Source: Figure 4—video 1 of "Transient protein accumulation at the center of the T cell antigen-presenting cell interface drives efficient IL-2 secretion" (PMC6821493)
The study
The authors film mouse T cells meeting antigen-presenting cells (APCs), alter where adaptor proteins such as LAT localise by fusing them to extra protein domains, and test what this does to T cell activation.

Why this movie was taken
It is a representative example for one LAT fusion. A primary 5C.C7 TCR transgenic mouse T cell expresses LAT V3-GFP (LAT fused to the PKCθ V3 domain and GFP). The APCs are CH27 mouse B lymphoma cells, without GFP, loaded with 10 µM MCC peptide; anti-CD80 plus anti-CD86 (10 µg/ml each) block CD28 costimulation. Top: differential interference contrast. Bottom: matching top-down maximum projection of the 3D GFP stack from a spinning disk confocal, in rainbow-like false colour (low blue to high red). One time point every 20 s, played at two time points per second, so file frames repeat. No clock or scale bar is visible in the supplied frames.

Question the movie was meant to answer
Where in the T cell is LAT V3-GFP, and does its distribution change over time as the T cell meets an APC under costimulation blockade?

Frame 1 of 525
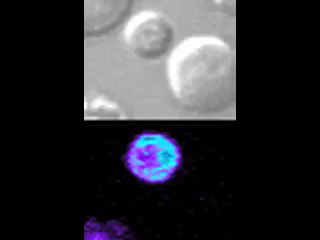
The small round cell is the 5C.C7 T cell, and the much larger cell beside it, which carries no GFP, is probably its CH27 partner. The T cell's receptor recognises MCC peptide on the B cell's MHC class II. In T cells generally, receptor engagement activates Lck and ZAP-70, which phosphorylates LAT, a membrane-anchored adaptor. LAT then assembles PLCγ1, Grb2 and other partners to drive calcium and Ras signalling, while actin spreads the contact into an immune synapse.

PKCθ's V3 domain is known to link to CD28 through Lck and to help bring PKCθ to the synapse centre (PMC3425079). Fused to LAT, it may pull LAT there too. Here anti-CD80/CD86 deny CD28 its ligands, which should weaken that link. However, in 5C.C7 cells on bilayers the V3 linker steered PKCθ even without CD28 engagement, although it was not sufficient on its own (PMC3994095). The movie tests where the fusion goes under these conditions.

For now the T cell looks unpolarised: it is round, with no flattened interface, and its edge only approaches or barely touches the APC. LAT V3-GFP is spread around the cell at low to moderate level, weaker over the middle, probably where the nucleus excludes it. It is somewhat richer along the APC-facing side and one neighbouring edge, but forms no focused cluster; projection cannot separate membrane from vesicular pools. A second, dimmer GFP-positive cell lies nearby.

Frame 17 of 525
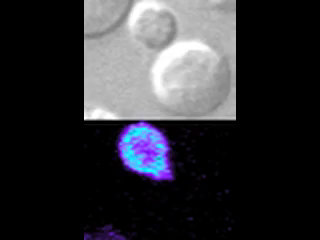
The T cell now makes its first clear contact with the B cell, probing it before any synapse has formed. In what is probably a single 20 s step, the gap between them closes, and the GFP outline changes from round to teardrop, with a short point directed toward the APC. Growth this fast is typical of actin-driven membrane extension, which in T cells generally lets receptors sample peptide-MHC and then widens into a flat interface. Being pulled out at an adhesion point is an alternative, since the cells have also shifted relative to each other. No broad interface is visible yet.

LAT V3-GFP enters the protrusion but stays low there, so it is not yet recruited to the contact, although a thin tip would also look dim. The fusion remains mostly around the cell body, and the earlier enrichment on the APC-facing side has evened out, suggesting it was not early polarisation. Receptor triggering cannot be read from this marker alone.

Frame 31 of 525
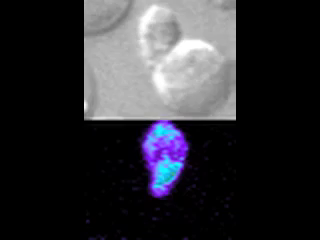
The T cell is converting its point contact into a broad one, spreading along the B cell's flank as the first stage of coupling. Its body is now elongated, with one side flattened against the APC and its leading end reaching further around it. All of this appears within one 20 s step, a speed that fits actin-driven spreading, which receptor signalling promotes in T cells generally.

LAT V3-GFP now peaks in the APC-facing half beside the interface, the first sign of polarisation toward the contact despite CD28 blockade. The bias is modest, because the distal pole is still nearly as bright and the peak has hardly risen. The enriched zone reaches well into the cell, so it is not purely a thin edge-on membrane layer. Surface LAT in a tilted or folded interface is one explanation, and LAT-bearing vesicles another. Vesicles may be the lesser contributor this early: in Jurkat cells on activating coverslips surface LAT clusters within seconds, whereas VAMP7 vesicles arrive only after about 45–60 s (PMC5964120). The nucleus probably occupies the dimmer region behind, so cytoplasm displaced forward may explain part of the gain.

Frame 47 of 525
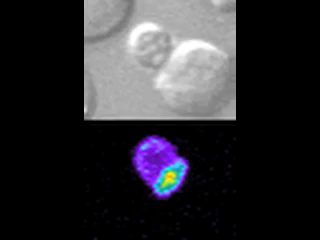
The T cell has consolidated its contact into a synapse-like interface and gathered LAT V3-GFP there, probably within one 20 s step. Its trailing body has drawn in and rounded up behind a broad face against the B cell. This fits actin-driven spreading at the front with contraction at the rear, although actin and myosin are not labelled.

LAT V3-GFP now forms a band across the contact, brightest near its middle, while the distal pole has dimmed. Twenty seconds is too short for new synthesis to explain this, and the cell's total signal has not risen, so existing protein probably moved by membrane flow, vesicle transport and capture at the interface. The sharp peak makes forward-displaced cytoplasm a less sufficient explanation than before. The central bias is compatible with V3 targeting and appears despite CD28 blockade, but it cannot be credited to V3. Receptor-driven capture of LAT could produce it, and in companion movies LAT fused to Vav or PLCδ PH domains also gathers at the interface under the same blockade. The band overlaps the APC's edge, so the interface is probably tilted, leaving membrane and subsynaptic vesicles unresolved.

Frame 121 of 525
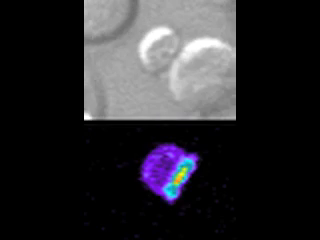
The T cell holds the synapse rather than releasing it, and draws LAT V3-GFP into a tighter layer there over about the first 60 s, then keeps it so for another 40 s. The broad patch first bends, then narrows by about a quarter as it straightens, while the body behind it stays rounded. The layer's edges end up flaring slightly beyond the cell body, fitting a spread, actin-supported contact, though actin is unlabelled.

LAT V3-GFP remains highest near the middle of the band. Its peak rises while the band narrows, then falls back once the layer is thin and shifts toward the other side of the middle, while the bright distal spots have faded. Retention is therefore sustained so far under CD28 blockade, probably through continued capture in receptor-driven LAT assemblies, V3 binding, or both. The thinning could reflect vesicles fusing or moving closer to the membrane, but an interface turning edge-on would look similar, so some of the earlier depth was probably tilt. LAT phosphorylation and downstream signalling remain unmeasured.

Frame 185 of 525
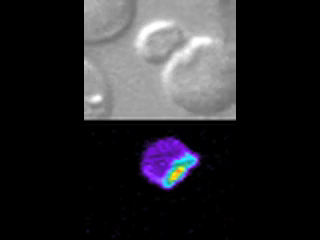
The T cell maintains its synapse for about another 80 s, and the coupling becomes more intimate. The B cell's rounded flank flattens along the T cell and ends slightly indented, while the T cell turns with the interface and lengthens along it. Adhesion, probably LFA-1 with ICAM-1, and actin-driven forces in the T cell could mould both surfaces, though neither is labelled and cell rotation may contribute to the apparent fit.

LAT V3-GFP stays concentrated at this interface under CD28 blockade, with its peak in the middle or just to one side and low signal at the distal pole. The peak brightens for a time, then falls back as the layer bends and thickens, so there is no lasting gain in recruitment. A reshaped or tilted interface, which changes how much membrane overlaps in projection, could explain that rise and fall as well as brief clustering. A blunt bulge of the T cell body beside the contact also appears and retracts within about 20 s, without releasing the synapse or drawing LAT V3-GFP away.

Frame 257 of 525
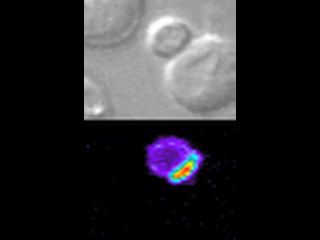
The T cell keeps LAT V3-GFP captured at the synapse for probably another 80–100 s, while the body behind it rounds up. The thick, bent layer becomes a compact band along the B cell's flank, which loses its indentation and straightens, so the moulding noted earlier was reversible. The dim centre and fine peripheral rim in the T cell fit a nucleus surrounded by residual plasma membrane and probably vesicular LAT V3-GFP.

Within the band the pool divides: for about three time points it shows two similar maxima a fifth of a cell diameter apart, then gathers off-centre and ends as one main peak near the middle. That peak is somewhat higher and its bright zone larger than at the start. This could mean clusters merging and growing, or simply a more edge-on interface. The band's edges are more restless: a weak GFP extension runs up one flank and is gone a step later, then that edge briefly juts out. These probably reflect actin-driven membrane ruffling, without dispersal of the main pool. A faint flap now reaches past the band over the B cell, possibly a thin lamella.

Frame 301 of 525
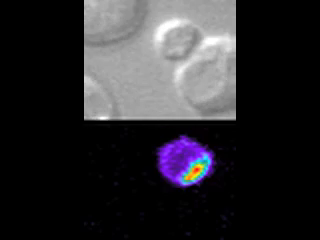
The T cell sustains the synapse for about another 60 s. The couple drifts together without separating, and LAT V3-GFP stays banded at the B-cell interface with low signal in the rest of the cell. Its peak again divides into two neighbouring maxima, brightens briefly, then returns to one main maximum near the middle with a weaker shoulder. The fusion is probably rearranging between nearby clusters inside a retained pool, although small tilts of the interface could also redistribute projected signal. Capture therefore still persists under CD28 blockade, with no lasting gain.

Away from the interface the cell surface is more labile. The faint flap over the B cell is gone within about 20 s. One step later a blunt lobe beside the synapse carries a modest LAT V3-GFP patch, then also disappears. It was probably a membrane ruffle or bleb, its patch reflecting folded membrane or nearby vesicles. Because the synaptic band did not dim meanwhile, the lobe gives no sign of a competing pole or loss of polarity.

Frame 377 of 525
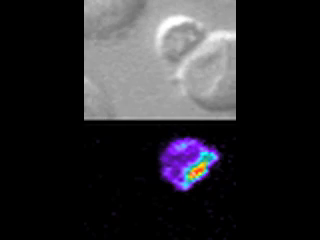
The T cell is widening its grip on the B cell while keeping the main LAT V3-GFP pool near the centre of the synapse. Over probably about 100 s, one contact edge pushes out along the B cell, then the opposite edge follows a step later, making the T cell briefly fan-shaped. Both edges then shorten, but the contact keeps flared corners and a flatter face. This outlasts the earlier one-step ruffles and fits renewed actin-driven spreading, although traction between the moving cells could also stretch the edges.

The extensions carry only low to intermediate LAT V3-GFP. The peak stays in the middle or toward one side, with modest fluctuations, so capture remains central as the contact spreads, still under CD28 blockade. Thin edges would also look dimmer in projection.

Late in the interval, a modest patch of LAT V3-GFP appears at the distal pole, probably vesicles gathering or folded membrane. The synaptic band does not clearly dim, so this is not evidence of lost polarity.

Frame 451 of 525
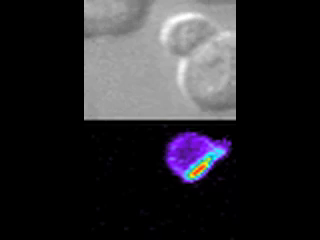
The T cell keeps its LAT V3-GFP pool anchored at the synapse for probably another 100 s while its contact edges take turns extending and retracting. The band first lengthens and thins into a straight line with both corners drawn out, then within a step the corners pull in and the cell rounds up, so the wider grip was temporary. Small ruffles then appear at both edges. A broad lobe with little LAT V3-GFP swells at one edge and is gone a step later, while the opposite edge lengthens into a tapered projection along the B cell with a faint flap beyond it. This probably reflects local actin-driven protrusion, though the moving B cell could also pull on an adherent edge.

The LAT V3-GFP peak dims modestly as the cell rounds and the band thickens. It stays dim even after the band has thinned again and recovers only at the last step, so tilt alone does not easily explain it; looser and then tighter clustering is possible. The peak ends nearer the edge opposite the projection, probably because the contact lengthened on one side without the main pool following. The distal patch weakens within a step, supporting a transient gathering rather than lost polarity. Retention under CD28 blockade therefore persists.

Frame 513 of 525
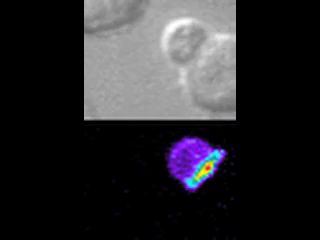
The T cell ends the sequence still coupled to the B cell, having swapped which contact edge is extended and then drawn both in, over probably about 80 s. At first both edges are out together: the earlier projection stays extended to the limit of the field while the opposite edge sends out a taper, giving the widest contact of the sequence. A step later the first projection has drawn in and the new taper lengthens, then it too withdraws. The body becomes briefly angular and then rounds up as the interface turns with the moving pair. This probably reflects local actin-driven protrusion and contraction, although traction from the B cell could also stretch an edge.

LAT V3-GFP stays in the synaptic band throughout. Its peak dims modestly during the edge exchange, then recovers as a small focus near the middle, so the off-centre position noted earlier was temporary. Clusters may be regrouping centrally, but changing tilt could look the same. A small patch on the flank beside the contact disappears within a step, probably vesicles or folded membrane.

Central retention thus persists for most of the movie under CD28 blockade. Whether V3 causes it, and whether the pool signals, needs unfused LAT and activation readouts.

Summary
T cell receptors recognise MCC peptide on the B cell, and the T cell builds a synapse where LAT can assemble signalling partners. LAT V3-GFP reports where the fusion gathers, not whether it is phosphorylated. The image changes every 15 file frames, giving 35 time points over 680 s.

At the start the fusion was spread around a round T cell. The cell touched the B cell with a short point at about 20 s and flattened against it by 40 s, as LAT V3-GFP became modestly biased forward. By 60 s a central peak had formed without a rise in the cell's total signal, too quickly for new synthesis, so existing protein probably moved by membrane flow, vesicle transport and capture. The deep patch became a thinner layer by about 120 s, through vesicle movement or a change of tilt. The pool then stayed at the interface to the last step, about 680 s, sometimes splitting into two close maxima and rejoining, while the couple drifted, the B cell changed shape and the contact edges repeatedly extended and retracted, probably by actin-driven protrusion.

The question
LAT V3-GFP begins distributed around the T cell, without a focused cluster (frame 1). It starts to favour the APC-facing half at frame 31 and peaks near the middle of the interface by frame 47, about 40 s after first contact. It then remains there, usually central or slightly to one side, under costimulation blockade (frames 121–513), with fluctuations but no lasting loss.

For this cell, the movie clearly answers both where the fusion goes and whether its distribution changes. It only partly resolves the compartment, because projection and tilt mix membrane with vesicles beneath it. It cannot show that V3 caused the localisation, that CD28 blockade was complete, or that activation changed. In companion movies LAT fused to Vav or PLCδ PH domains also gathers at the interface under the same blockade, so accumulation there is not unique to V3; display scaling prevents comparing amounts. Other work in 5C.C7 cells found that V3 can steer PKCθ without CD28 engagement but is not sufficient alone (PMC3994095), so blockade need not abolish any V3 effect.

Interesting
1. Contact edges extend alternately while the main LAT V3-GFP pool stays behind (frames 377–513). Central capture may be separate from peripheral actin protrusion. I am moderately sure, because thin edges look dim. Test by imaging F-actin and a membrane dye with the fusion, then inhibiting Arp2/3.

2. The early accumulation reaches deep into the cell before becoming a thin layer (frames 31–91). Vesicles may deliver LAT and then fuse or draw closer to the membrane. Confidence is low, because an interface turning edge-on or a folded membrane would look similar, and in Jurkat cells on coverslips surface LAT clusters before VAMP7 vesicles arrive at about 45–60 s (PMC5964120). Test with full 3D reconstruction, TIRF on activating bilayers, VAMP7 co-imaging, and photobleaching the synaptic pool to measure resupply.

3. The B cell's flank indents against the T cell and later straightens (around frames 185–257), so the T cell may push on its partner or adhesion may remodel both surfaces. The shape change is fairly clear, its cause uncertain. A companion electron tomogram of a fixed LAT V3-GFP T cell shows finer interdigitating folds at its interface with the APC. Test by labelling the B cell membrane, blocking LFA-1 or inhibiting actin in each cell separately, and measuring traction.

